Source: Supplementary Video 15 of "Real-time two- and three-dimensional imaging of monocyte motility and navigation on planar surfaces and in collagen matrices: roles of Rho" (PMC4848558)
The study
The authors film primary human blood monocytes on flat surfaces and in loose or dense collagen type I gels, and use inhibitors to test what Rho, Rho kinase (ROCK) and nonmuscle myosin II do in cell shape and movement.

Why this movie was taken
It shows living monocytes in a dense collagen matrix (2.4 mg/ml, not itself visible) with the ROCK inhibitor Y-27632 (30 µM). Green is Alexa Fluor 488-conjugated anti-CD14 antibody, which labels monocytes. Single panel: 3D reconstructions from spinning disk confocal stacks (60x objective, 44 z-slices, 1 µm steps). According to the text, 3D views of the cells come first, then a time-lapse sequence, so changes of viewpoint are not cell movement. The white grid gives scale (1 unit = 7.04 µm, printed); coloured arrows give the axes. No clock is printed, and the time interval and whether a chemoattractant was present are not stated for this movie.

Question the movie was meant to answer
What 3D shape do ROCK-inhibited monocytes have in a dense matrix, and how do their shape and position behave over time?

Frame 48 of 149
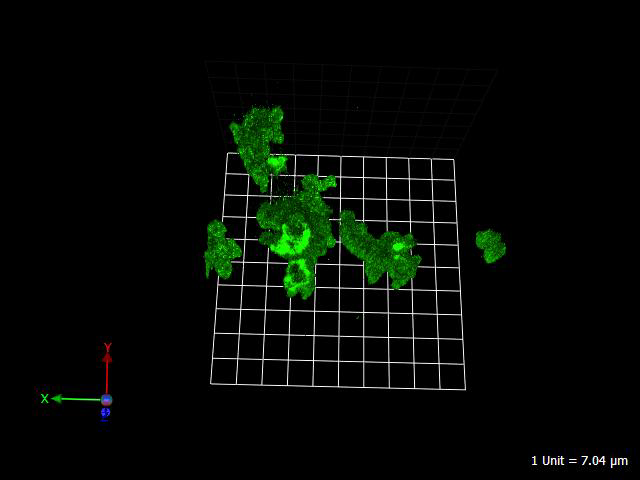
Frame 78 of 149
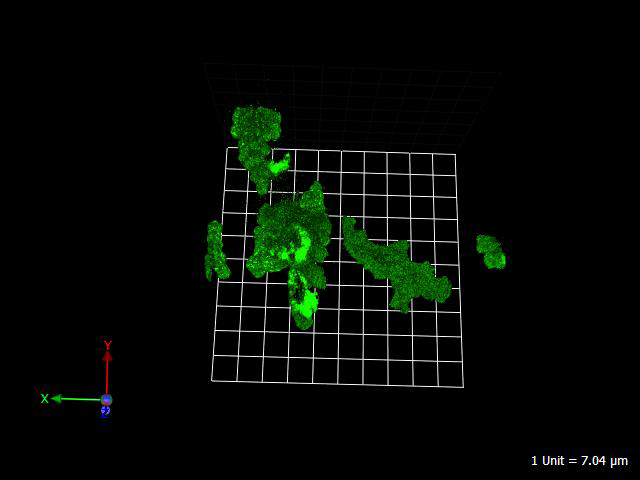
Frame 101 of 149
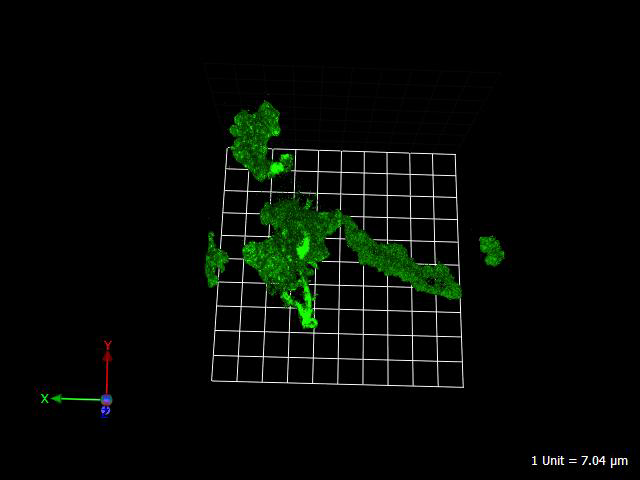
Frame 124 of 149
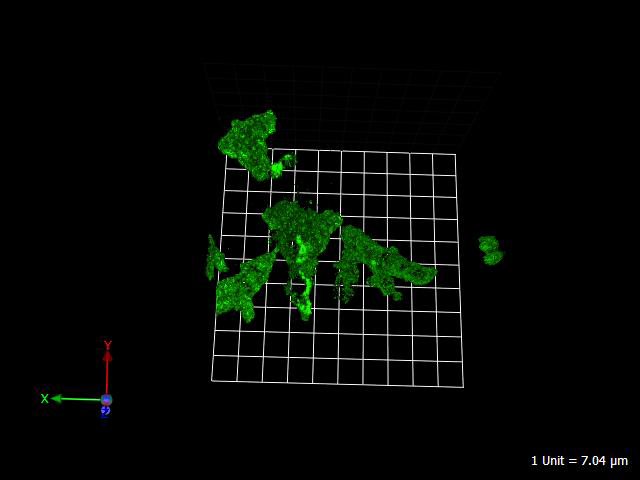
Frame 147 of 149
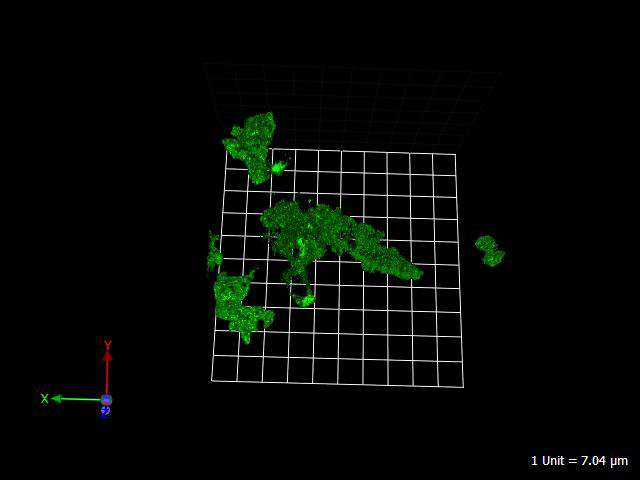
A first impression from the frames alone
The departing deep monocyte may leave a membrane fragment behind. The hooked prong becomes a cone (78), a thin remnant (84-101), a small detached-looking Y or dot (109-113) and then one or a few specks (121-147). The presumed owner is by then on the far side of the near body. Specks thus persist at about the former rear position instead of being withdrawn with the cell. Defective tail release under ROCK inhibition is known to leave stretched tails in monocytes on flat surfaces, so membrane tearing or migrasome-like shedding in 3D is plausible, but this is inference. The remnant could also be the tip of a near-body process.

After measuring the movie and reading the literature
A departing immune cell leaves a fluorescent speck
In one of one such event, the thinning rear of a drug-treated immune cell moving away through a collagen gel shrank to a tiny fluorescent speck that stayed in place; it may be a scrap of cell membrane, but its height and any link to a cell could not be tested.

When a monocyte crawls off, its rear must let go. Here ROCK, a kinase that helps tails retract on flat surfaces, was blocked in dense collagen, and the first reader asked whether one deep cell left a piece behind.

What could not be tested comes first. The time-lapse has one fixed viewpoint, so the speck's height is unknown; there is no membrane marker; and a very thin tether could be invisible. The count is one event, with none seen in the two other usable time-lapses.

The observation itself holds. The sequence contains only 14 volumes, each shown for several frames. A lobed prong sticks out beyond a nearer cell. Over six volumes it shortens to a stub whose tip stops moving. At 112 it looks like a separate dot, at 118 it touches the near-body edge again, and from 124 a dim speck about 1 µm wide stays within about 2 pixels until the end, nearly vanishing at 130. None of 3000 empty windows came close to its persistence.

Meanwhile a bright lobe leaves on the other side. Its brightness fits the deep prong, so it is probably the same cell. Its tail later ends in dark space, some 20-25 µm from the speck in projection. A scrap or retraction-fibre tip left at the old rear is my preferred reading, at about 50%.

Against it stand several measurements. A haze patch lies about 13 pixels away from the beginning, so the residual dim dot could be old antibody debris. I fitted a camera to the grid and followed the speck's line of sight through the first volume. It is dark in the space between the deep and near layers, so such debris would have had to be hidden inside one of those layers. That narrows the debris rival without removing it, and the same line also crosses the near body, so a near-body process survives too. The deep cell lies close to the grid floor; if that is glass, this is the exception the authors name for long tails in gels.

The link to ROCK inhibition is untested. Most of the rear did retract, and ROCK1 inhibition lowers migrasome number in other cells.

Figs 7 and 8, the captions and the passages read do not report it. The nearest opened paper shows monocytes shedding migrasomes after LPS; only the collagen-plus-inhibitor setting would be new. Raw z-slices of this recording could settle height and tether.

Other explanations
1. Pre-existing antibody debris uncovered as the cell left: about 20%. FOR: static speck at (298,193) from the first volume; a faint object at x about 296 just below the deep cell recurs in rotation views; isolated dots occur in untreated S13 before cells arrive and in S14. AGAINST: site brightness falls 187-137-74-33, so only the residual of about 35 could be static. Back-projection of the speck's line of sight into the first volume finds it dark between 0.30 and 0.45 of grid height and at the grid floor, so debris present then must have been hidden inside the deep-cell or near-body layer. Not refuted.
2. Tip of a process of the near body or another hidden cell: about 18%. FOR: contact in projection at 118; the first-volume sight line also crosses the near-body layer. AGAINST: continuous descent from the prong; mostly dim gap from 124 (minimum 0-5 at 124-141, 12 at 147).
3. End of an unbroken thin tether to the departed cell: about 11%. FOR: the owner's tail points roughly towards the speck. AGAINST: beyond the tail the display reads 0-6 at 135-147, which cannot exclude a sub-threshold tether.
4. Rendering or compression noise: about 1% (null).

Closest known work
Nearest opened: PMC11625823 (passages): monocytes shed migrasomes of about 2 µm after LPS, in vivo and in culture. Same: monocyte pieces detach behind the cell. Differs: LPS, no collagen gel, no ROCK inhibitor. Left as new: only the setting (dense collagen plus Y-27632), on one unproven event.
PMC4848558 (source, passages opened): same cells and drug, long tails on 2D; no shed fragments in passages read.
PMC7400516 (opened): ROCK1 inhibition or knockdown lowers migrasome number in NRK cells; opposite direction to a drug-induced migrasome.
PMC10200693 (passages opened): dendritic cells leave adherent ESCRT-marked membrane patches, structures also seen in collagen gels; blood monocytes did not form them.
PMC7806483 (passages opened): neutrophils leave integrin-dependent trails; different cell.
PMC5674152 and PMC10431918 (abstracts only, not opened): retraction fibres break and release migrasomes; neutrophil rear detachment depends on CD31.

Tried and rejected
Noise: rejected by the empty-window null. Photobleaching as cause of the fade: mean cell signal falls 86 to 77 against 187 to 36 at the site. Clean detachment at 112: rejected, it rejoins in projection at 118. Local texture as a depth proxy: ranges overlap (0.12-0.18), dropped. Direct tracking of debris in the rotation: too sparse, so replaced by the grid-camera back-projection, which narrows but does not exclude debris. A ROCK effect: no matched count possible. Searches for leukocyte fragments under Y-27632 or in collagen gave nothing closer.

